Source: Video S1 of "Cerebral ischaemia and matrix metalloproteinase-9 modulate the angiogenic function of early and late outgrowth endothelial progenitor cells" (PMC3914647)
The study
The authors grow endothelial progenitor cells from spleens of wild-type and MMP-9 knockout mice, after permanent occlusion of the middle cerebral artery or sham surgery. They ask whether cerebral ischaemia and the protease MMP-9 influence the angiogenic function of these cells.

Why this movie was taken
It is the wild-type control condition, one of four filmed (wild-type or MMP-9 knockout, control or ischaemic). The cells are late outgrowth endothelial cells (OECs) from sham-operated wild-type mice, seeded on Matrigel matrix for an in vitro vessel formation assay. Single grey-scale panel with no colour marker, 100x. Imaging is stated to start 1 h after seeding, then every 30 min up to 24 h; the file has 54 frames, which does not match this exactly, and no clock is printed. Scale bar 0.1 mm. The authors scored complete rings and branching points every 2 h. The condition is taken from the caption; nothing in the frames labels it.

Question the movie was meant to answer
How do the shape, movement, contacts and arrangement of control wild-type OECs on Matrigel change over about a day, if at all, and when?

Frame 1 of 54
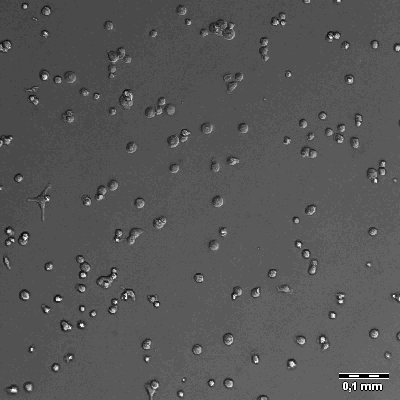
These are late outgrowth endothelial cells, grown from the spleens of sham-operated wild-type mice and laid on Matrigel, a soft basement-membrane gel rich in laminin and collagen IV. In other endothelial cultures on this gel, integrins grip the matrix, actin-driven protrusions extend, and actomyosin pulls on the gel; cells then lengthen, find neighbours and join into cords that enclose rings. Proteases such as MMP-9 could help by clipping matrix or freeing bound growth factors. This control supplies the baseline against which ischaemia and MMP-9 loss are judged, through rings and branch points.

At this stage, stated to be about an hour after seeding, the cells have landed but hardly engaged the gel. Nearly all are still round, roughly 10 to 25 µm across, and scattered singly or in clumps of two to five that probably settled together or met by chance. The size range suggests a mixed population, and some of the small, highly refractile bodies may be dying cells or fragments. A few cells are ahead: one has already sent out three thin processes, the longest about 40 µm, and several others are elongated or bent. No cords, branch points or rings exist yet, so any network seen later must be built from this dispersed start.

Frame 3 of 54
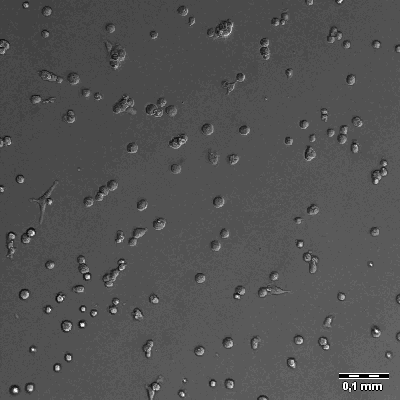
Small groups of cells are drawing together while only a few cells explore the gel. The large upper clump has tightened into one lobed mass, and several touching pairs now look like single, larger bodies. Cadherin adhesion plus cortical actomyosin tension probably pulls these contacts tight, though one cell climbing over or engulfing another would look similar.

Protrusion is still limited and reversible. One cell has stretched into a spindle about 50 µm long and now touches a round neighbour, and the three-armed cell keeps its processes. Another cell put out thin processes, then withdrew them as it shifted roughly 30 µm, which suggests that its grip on the matrix was weak or that it was probing before committing. One upper clump now bears a pointed extension.

Most isolated cells remain round and nearly stationary, so these early contacts come from local movement and compaction. There are still no multicellular cords or rings.

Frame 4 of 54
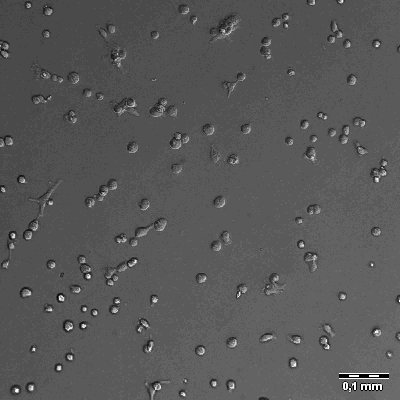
The cells are now gripping the gel and reaching one another, so contact is shifting from chance touching to links made by protrusions. The teardrop cell below centre-left has extended a process onto a large round neighbour. The three-armed cell's lower arm now meets a round pair: the pair has moved roughly 15 µm toward it while the arm shortened, which fits actomyosin traction through a new adhesion, although the pair could have crawled there itself. At the left edge, two cells are joined by a thin strand about 30 µm long, either a process or a tether left as they separated.

More single cells have elongated, and the large upper clump is spreading, with pointed extensions at its edge. Other clumps have loosened, and some apparently single bodies now show as two or three cells, so the compaction I described earlier was partly temporary, perhaps cells stacked on each other; division could explain some pairs. The links remain isolated, with no rings.

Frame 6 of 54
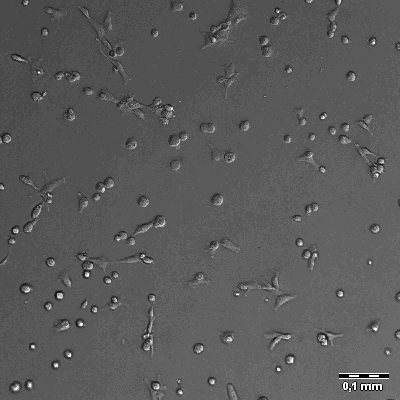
The cells are switching from probing to building short multicellular chains, as more of them lengthen and link end to end. Below the teardrop cell, two touching cells moved apart but kept a thin bridge, so this cord, now roughly 140 µm long, grew by stretching an existing contact. Further down, separate small groups extended toward each other and aligned into a line of about 110 µm, so chains also form by cells reaching across gaps. The two upper-left clumps have joined too.

The pair below the three-armed cell is now spindle-shaped, so those cells were spreading themselves and were not simply pulled in. Junctional adhesion probably holds these links under actomyosin tension, while strained gel may guide neighbours, though chance contact between motile cells could suffice.

One large round cell above the centre became two-lobed, which looks like division and would support that origin for some pairs. Many cells remain round, and no chain has closed into a ring.

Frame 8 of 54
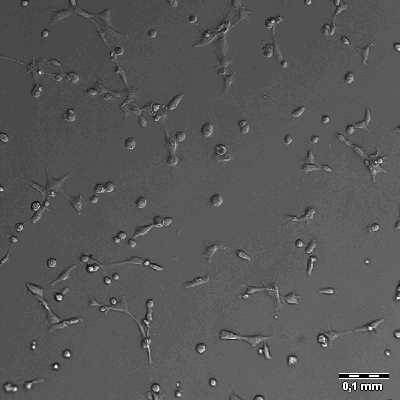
The cells are now joining short chains into branched networks, so the basic parts of the assay's branch points are appearing. In the upper left, the descending chain reached the neighbouring clump, which also sent a process to a round pair below; that pair elongated, giving a nearly continuous structure roughly 350 µm long. In the lower left, a spreading cell reached the vertical chain with one long process and then held the link, forming a side branch.

Recruitment is quick once a cell spreads: several round cells flattened, lengthened and joined neighbours within two frames. Rac- and Cdc42-driven protrusion probably finds partners, while junctions and tension decide which links last. Some fail, as the touching pair just below the centre has separated.

One cell probably divided. A round cell beside the two-lobed one showed a line across its middle at frame 7 and had become two similar, smaller bodies by frame 8, with almost no change in total area, which fits cytokinesis better than the arrival of a second cell. The two-lobed cell itself has a single outline again, so division is less certain there; overlapping cells are an alternative. Many cells stay round and no ring has closed.

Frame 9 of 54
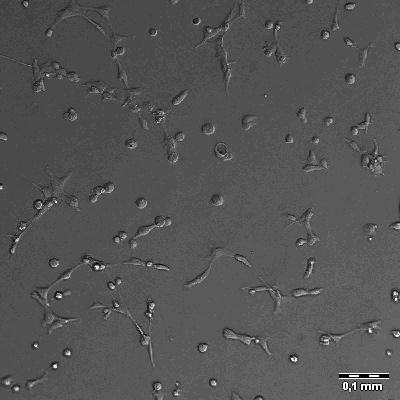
The cells are now merging whole chains, so the network grows in larger steps than one-cell recruitment. In the lower left, a spindle at the end of the horizontal chain reached the branched group beside it, producing a continuous cord roughly 400 µm long. Just right of there, the side-branch cell sent a thin process of about 50 µm to a round pair, adding an arm.

Elsewhere, three separate cells near the centre linked into an arc of about 150 µm within one frame. The beaded chain at the left edge drew in its far end and became a smoother cord, probably through actomyosin shortening and tightening junctions. Long processes at the top left now appear to enclose a small triangular space, a possible first ring, though its thin sides could still fail.

Remodelling remains two-way: the lower-centre chain withdrew its long leading process. One round cell now has a swollen, hollow-looking outline, perhaps vacuolation or injury, not a network ring.

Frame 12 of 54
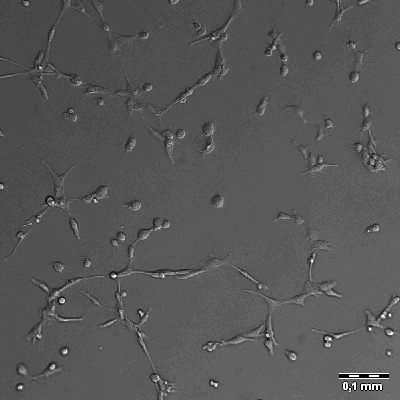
The cells have turned local branches into a connected network, largely by joining chains that already existed. In the lower half, the left cord linked to the central arc, which reached the right-hand group as that group joined the lower-centre chain; together they form a cord spanning roughly 600 µm. The neighbouring vertical chain and then a short chain above plugged into the same hub, making a multi-armed branch point. One side cell appears to have folded alongside the cord, leaving parallel, overlapping cells; junctional adhesion and actomyosin tension probably drive such thickening.

In the upper field, an elongated cell bridged the descending chain and the left network. The small triangular space I suggested as a first ring has opened out, so it was not stable. A larger loop nearby looks nearly closed, but one side is very thin.

The hollow cell swelled to about 35 µm beside a round neighbour, favouring vacuolation or injury. Many right-hand cells remain unconnected, so network growth is uneven.

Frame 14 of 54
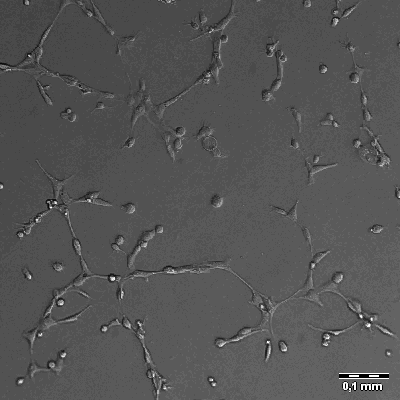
The cells are now joining separate networks while tension tests the older links. In the lower left, a round cell lying in the gap stretched into a spindle, bridging the star-shaped group's lower arm and the main cord; recruiting one cell thus merged two assemblies. At the other end, an elongated cell connected the right-hand group to its lower-right neighbours, so the network now spans roughly 700 µm. A chain of about 240 µm has also formed along the right side, so that region is catching up.

The hub is less secure: the vertical chain has thinned to a faint strand below it, and the short chain above has shortened and nearly detached. Actomyosin pull from several arms probably outweighs weak junctions, though cells crawling away would look similar. In the upper field, gaps have opened in the nearly closed loop even as cells gather at its lower junction, so no ring is secure.

The hollow cell shrank from about 35 to 25 µm at frame 13 and then re-enlarged to nearly 30 µm, so its volume moves both ways, which argues against simple progressive swelling.

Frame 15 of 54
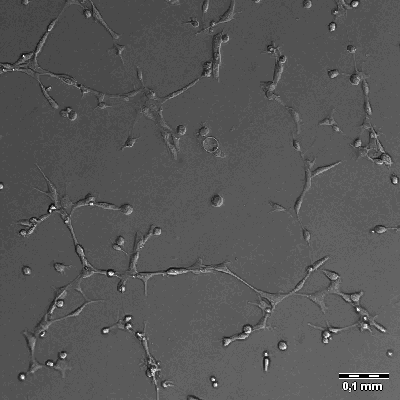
The cells are now closing local loops and repairing some links while losing others. In the lower left, two neighbouring side processes of the same cord met at their tips, enclosing a triangular space roughly 100 µm long. It is the clearest ring so far, and it formed by branches meeting rather than by a chain bending around. Its upper side is thin, so it needs to persist before it counts as stable.

At the hub, the short chain that I thought was detaching has re-joined the main cord, whereas the vertical chain has lost its clear connection: cells at both broken ends have rounded or retracted, which fits recoil of a tensed strand after adhesion failed.

The star-shaped group captured a round cell, and on the right, spreading cells linked the upper chain to the lower network through thin strands, a column of about 450 µm. In the upper field, the left network joined the central junction, but the right-hand chain split from the cell above and the loop remains open.

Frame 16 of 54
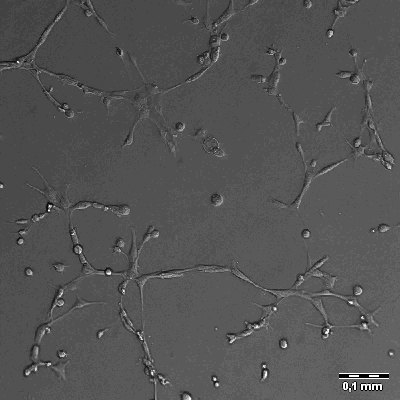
The cells have bridged the broken link at the hub and enclosed a new ring there. The hub cell's downward process lengthened to roughly 100 µm and met the top of the detached chain, while loose cells beside that chain lined up toward the small bright cell below the hub. These two nearly parallel links enclose a narrow space. Protrusion from one side and recruitment from the other probably made the repair, rather than recoil reversing.

The triangular ring from the last note has failed: its thin upper side withdrew, so that contact was only transient. In the lower right, cells aligned into the main cord, and a descending process reached the chain below, enclosing another probable ring.

The right-hand upper chain gained an elongated bridge to the neighbouring cluster, but its lower link weakened as the connecting cell rounded up. In the upper field, the chain rejoined the cell above. The hollow cell now looks crumpled, favouring injury over a stable vacuole.

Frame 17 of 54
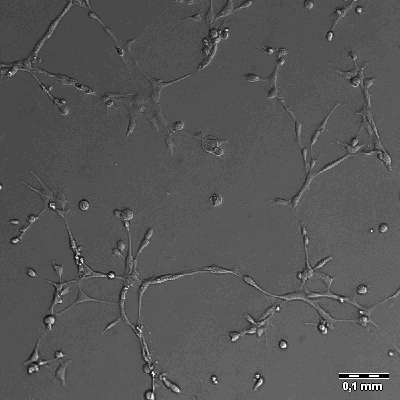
The cells have consolidated the ring below the hub: both of its sides are now thicker, continuous cords, and a formerly lone cell has lengthened onto its outer side. Persistence with thickening suggests that the junctions there can bear tension better than the earlier thin links.

Beside it, the three-armed side-branch cell has reached the horizontal cord, probably re-enclosing a triangular space. Its other arm nearly touches the new ring, so a further loop may follow. The left chain paid for this, with its cells rounding and parting below. The star-shaped group lost its side arm, whose end cells now appear to cap the hub's upward process, so cells can change partners.

On the right, a round cell stretched into the gap and restored the link between the upper column and lower network. In the upper field, the left network detached again from the central junction. The hollow cell has regained a smooth outline, weakening my injury reading, while an isolated round cell is now blebbing.

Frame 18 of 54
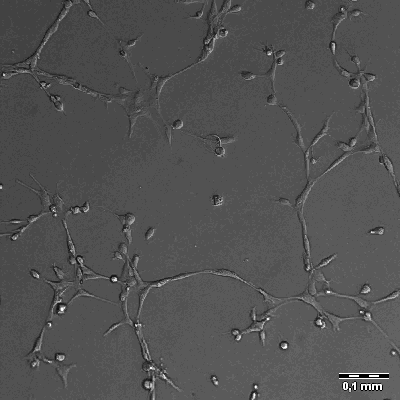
The cells are extending the network's reach while shedding weak side links. At the upper right, cells stretched downward and joined the right column, and at its base another sent out a long process. In the lower right, the small cluster attached to the main cord by a broad strand, and a new process about 90 µm long reaches a lone cell. In the lower left, the broken left chain has re-formed.

The hub ring persists, though its left side has thinned as cells bunched toward the hub. The three-armed cell now appears to touch that ring, but its contact with the horizontal cord is uncertain. The hub lost its right upper branch: one cell was left isolated while the stump shortened, consistent with actomyosin retraction after junction failure.

In the upper field, the left network rejoined the central cells just as the descending chain snapped, so tension may be shifting between routes. The hollow cell has lost its round outline, leaving a curved rim beside an elongated cell, probably collapse.

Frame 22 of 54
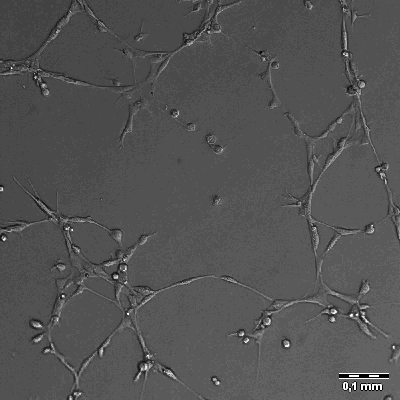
The cells are now closing rings of 100 to 200 µm across several parts of the network, mostly by extending side arms between cords that already exist. In the lower left, a side arm of the hub ring lengthened to meet the foot of the left chain, and the three-armed cell's thin process held, so a large ring is enclosed. The star-shaped group then reached the cell capping the hub's upward process, closing another loop above. In the upper field, a thin chain joined the descending chain and completed a large, still delicate ring. On the right, side branches closed two small triangles and recruited a lone round cell.

Closure has costs: the hub ring that I called consolidated has largely filled in as cells bunched and spread inside it, the probable lower-right ring opened, and the link to the upper-middle chain thinned and then broke. Actomyosin tension probably straightens well-joined cords and pulls weak ones apart. The isolated cells below the upper network have rounded up, perhaps because they lost tensed contacts. The hollow cell among them has re-formed as a smaller sphere of roughly 20 to 25 µm with granular contents, so deflating did not destroy it, whereas the cell that was blebbing is a shrunken, motionless remnant, probably dead.

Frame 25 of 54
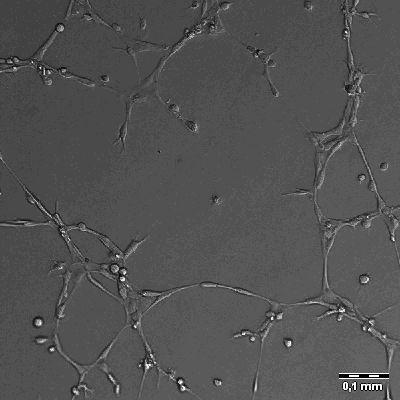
The cells are now reinforcing some rings while others fail under tension. On the right, a cross-strand firmly joined both sides of the column, enclosing a ring roughly 130 µm across. Its lower leg let go, folded against the cross-strand, then re-attached; the small triangle it made has since filled with cells. Above, two neighbouring cords drew together, so small loops are being lost by zippering and crowding, probably through spreading junctions and actomyosin tension. The main cord parted near its middle but rejoined by the next frame, showing that a tensed break can heal quickly.

The large lower-left ring persists. The delicate upper ring failed as its lower cord and thin upper chain pulled apart, leaving rounded cells nearby. The upper-middle chain bridged to the right column only transiently, then recoiled, but now has a thin link to the upper network.

The rounded cells below that network have lined up and rejoined it, so their rounding was largely reversible. Another cell has rounded at the lower right, perhaps detaching or entering division.

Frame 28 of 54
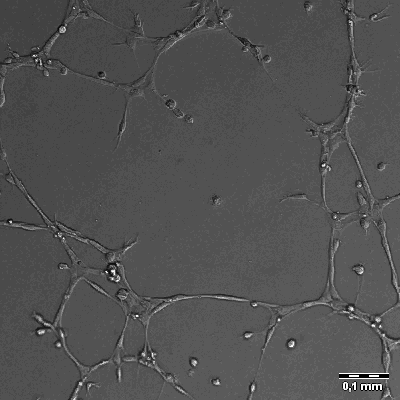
The cells are now turning open side arms into rings while older cords straighten. In the lower left, a short cell bridge joined the large ring's lower right corner to the descending chain, enclosing a narrow space about 80 µm long. On the right, the cross-strand drew the two sides of its ring closer, from roughly 105 to 75 µm apart, and an outer strand lengthened to close another ring below. The upper ring also appears re-enclosed, so its failure was reversible, although its top strand is thin.

The main cord parted again, then healed into a straighter, continuous strand; probably opposed tips re-contact before recoiling far, and actomyosin then tensions the repair.

Losses continue: the upper-middle chain shortened, the cells below the upper junction rounded again, and the lower-centre side arm left a cell isolated. Round cells beside the large ring spread onto its wall, whereas those at the hub became an irregular, refractile clump, perhaps blebbing or dying.

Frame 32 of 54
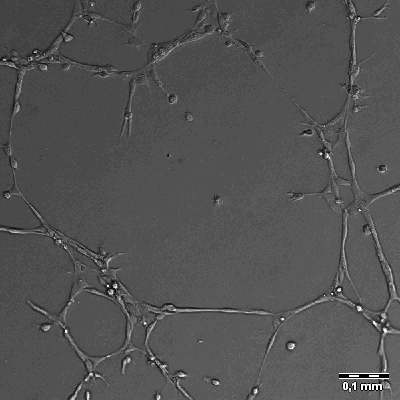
The cells are now closing the network on its largest scale while tightening its smaller meshes. The upper-middle chain sent a thin strand to the right column; an early link was lost, then re-formed, and now appears to close a loop about 650 µm wide. Its left side, a chain drawn roughly 30 µm inward, is continuous, but the new strand is the obvious weak point.

On the right, the cross-strand shortened and both sides of the column converged as cells spread at their junction, so the rings above and below narrowed. Junctional zippering and actomyosin tension probably drive this; the lone cell in the lower ring joined its wall.

The large lower-left ring persists, rounder and with smoother walls, which fits more balanced tension. Beside it, cells spread into a sheet across the hub and the refractile clump dwindled to a few bright bodies, through re-spreading or loss of dying cells.

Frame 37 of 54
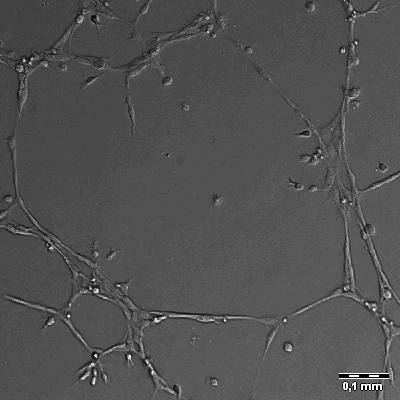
The cells are now consolidating the network, keeping its large loops while squeezing out small spaces and shedding side branches. The strand that I called the large loop's weak point has held and thickened as cell bodies spread along it; sharing the load probably helps it survive, although its upper attachment is now thin.

On the right, the small space above the former cross-strand has largely closed as its walls merged into a flattened cell group, and the thin lower leg has zippered against its neighbour. Spreading junctions and actomyosin shortening would both give this pattern. The side arm there let go only at the end, leaving two compact cells.

The large lower-left ring persists, while the side gap beside it narrows. Its lower chain lost its far connection and drew back into a tuft of spindly cells, whereas its left arm lengthened to roughly 115 µm. Farther up, a new process from the left chain appears to close a small triangle. Most isolated round cells stay put, so recruitment has slowed.

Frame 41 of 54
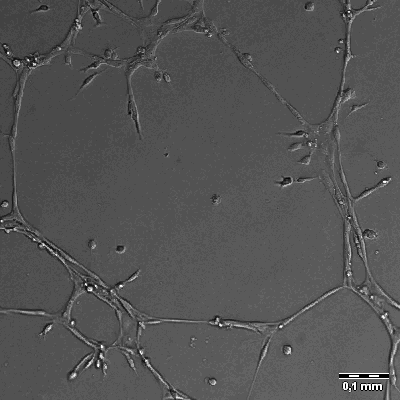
The cells are keeping the large loop while flattening across the tight spaces around it, so the network is getting simpler. The loop's diagonal strand thinned until no link was visible across about 20 µm at frame 39, but it was bridged again by frame 40 and is now thicker and continuous up to its formerly thin upper attachment; either a very fine thread persisted or the parted tips quickly met again. On the right, the column's two legs draw closer and cells spread into a web where they meet the main cord, shrinking the gap between them. The lower-left ring persists, narrowed from about 120 to 100 µm, but cells have filled much of its side gap and the small triangle on the left chain. Junction zippering and spreading, with actomyosin tension, probably drive this.

The network's edges stay dynamic. The arm right of the column lost its far contact in the last frame and shortened, whereas the detached side-arm cells regained a thin link to the column. Several cells now point outward as short spindles. One round cell crept about 70 µm to another beside the upper cord, so recruitment has slowed but not stopped.

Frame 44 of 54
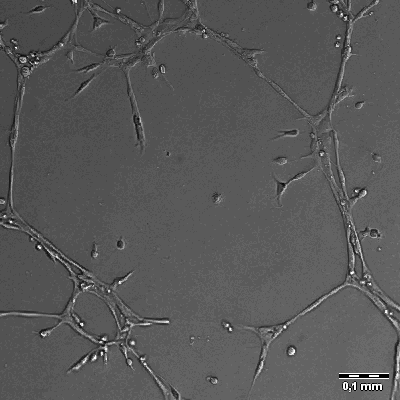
The cells have almost lost their largest closed loop, because the lower main cord gave way near its middle. The cord was still continuous at frame 42; by frame 43 its thick ends were about 60 µm apart, and they now lie more than 100 µm apart, with bright bodies left near the right-hand end. A hair-thin, straight thread still spans the gap in both frames, so the break is not complete; it could be a drawn-out cell tether or a strand of gel. Earlier breaks in this cord closed quickly, but this gap is still widening. Actomyosin tension probably exceeded what a thin junction could hold, though death of a linking cell is possible.

The rest of the loop keeps its shape, so other cords and gel adhesions, and perhaps the thread, probably hold it. Beside the lower-left ring, the cord wall has swung inward and nearly closed the side gap, as expected if the broken cord's outward pull was lost.

On the right, the column's legs continue to zipper together and the outer arm shortens further, while the regained side arm thickens and spreads a forked cell. Several loose cells extend processes, so motility persists even as meshes are lost.

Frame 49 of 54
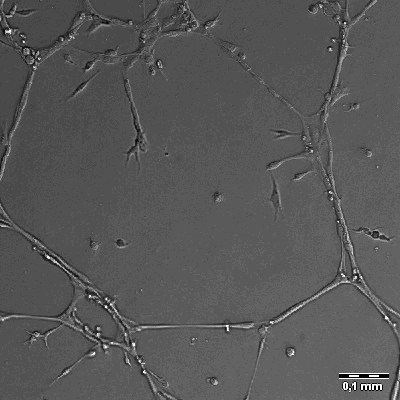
The cells have rebuilt the main cord along the hair-thin thread that survived in the gap. The thickening advanced mainly from the right-hand end, even as the left stump first retracted toward the ring; by frame 47 the two thick parts nearly met, and by frame 49 they formed one straight cord. The thread probably guided cells along it and bore the new tension, whether it was cell tether or gel; in other endothelial networks, aligned matrix strands between cells are thought to guide such extensions (PMC6327038). The repaired cord is now thinnest where it meets the right-hand node, a likely next weak point.

Elsewhere, tension keeps simplifying the mesh. The lower-left ring has narrowed as its side gap zippered shut, the column's lower slit has almost closed, and the outer arm was absorbed. The loop's diagonal strand has thinned, and its left side has bowed out of view, so complete closure cannot be confirmed.

Beside the column, the forked cell detached and became a spindle, while a neighbour attached. The hanging chain's tip sprouted fine processes, so exploration continues.

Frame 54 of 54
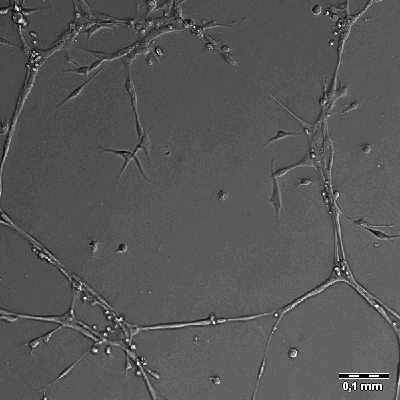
The cells have lost the large loop's diagonal strand as a cord, while the repaired main cord has held. The diagonal was continuous until frame 52, then parted within one frame, leaving a gap of about 60 µm crossed only by a barely detectable thread. Its upper part drew back as several cells rounded; its lower stump remains a straight process of 100 to 120 µm. By the last frame, a thin process from the upper tip cell runs most of the way to the stump, so re-bridging may be starting. Sustained actomyosin pull on a thinning link is the likely cause of the break. My predicted weak point, the main cord's right-hand junction, instead became smoother and continuous.

The column's lower legs zippered closer, and refractile bodies gathered around the lower-left ring, suggesting rounding or death. That ring and a flattened upper ring, about 140 µm long, remain enclosed. Exploration persists: the hanging chain's tip cell separated, grew long arms and touched the chain again, the spindle met the column's side arm, and two outer cells became distinct, one linked to the column.

Over the movie, dispersed round cells built branches, then rings, which tension reduced to fewer, longer cords, still remodelling at the end.

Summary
Wild-type OECs self-assemble by extending processes, joining neighbours and pulling the joined cells into tensed cords. Times assume 30 min per frame from 1 h; if the 54 frames instead span the stated 24 h, frame 32 falls at about 14.5 h and frame 54 at 24 h. At about 1 h (frame 1) nearly all cells were round and dispersed, in singles or small clumps. By 3.5 to 5 h (frames 6 to 9) many had lengthened and linked into chains, which then merged into branched networks by 6.5 h (frame 12). At least one cell probably divided early (frames 7 to 8). Rings appeared from about 8 h (frames 15 to 17), mostly as side branches met, and often failed or re-formed. A loop about 650 µm wide appeared closed by 16.5 h (frame 32). Afterwards recruitment slowed, partly because few free round cells were left, narrow spaces zippered shut and weak cords broke. By the end (frame 54, nominally 27.5 h) fewer, longer cords remained, two rings in view were still enclosed, and the loop's diagonal strand had parted, perhaps starting to re-bridge. Cadherin junctions, integrin grip and actomyosin tension probably drive this, but none was labelled; in other endothelial cells, blocking actomyosin prevented network formation on fibrous matrices (PMC6327038).

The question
Yes, the cells change in every respect asked. Shape goes from round to spindle or branched (frames 1 to 9); isolated round bodies fell from about 48 at frame 1 to 27 at frame 8 and 12 at frame 12. Movement goes from local shifts to active reaching and pulling, then slower remodelling with continued exploration at free tips. Contacts go from chance clumps to bridges that break, re-form and thicken (frames 14 to 28). Arrangement goes from scattered cells to branches (frames 8 to 12), rings (frames 15 to 32) and a coarser mesh (frames 37 to 54). The movie answers the sequence clearly but the timing only partly, because no clock is printed. One field cannot give typical ring counts, and it cannot show what ischaemia or MMP-9 does.

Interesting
First, the main cord gave way at frame 43, yet a hair-thin thread still spanned the gap, which widened past 100 µm, and became a cord again by frame 49, thickening mainly from one end. A surviving tether, cellular or matrix, may guide repair. I am fairly sure of the thread and the repair, unsure of what the thread is made of and whether it guides. Membrane and laminin labelling with laser cutting of the thread would test it.

Second, the network lost rings in two ways: cords broke, and neighbouring cords zippered together (right column, frames 25 to 54). A falling ring count could therefore mean failure or consolidation. I am fairly sure of both routes. Tracking each ring's fate, with low-dose blebbistatin and VE-cadherin blockade, could separate their causes.

Third, one round cell became hollow by frame 8, swelled, shrank and re-swelled, lost its round outline at frame 18, then re-formed as a smaller granular sphere by frames 21 to 22 and appeared to move up to rejoin its neighbours. This weakens lethal injury as the reading. It could be a large vacuole, perhaps akin to those proposed in endothelial lumen formation (PMC7307772), or like the giant vacuole of poorly attached mammary epithelial cells, which breaks into smaller vacuoles when they re-adhere (PMC11542918). I am fairly sure of the recovery but have low confidence in either identity. Fluid-phase dextran with a cell-death dye would distinguish them from injury.

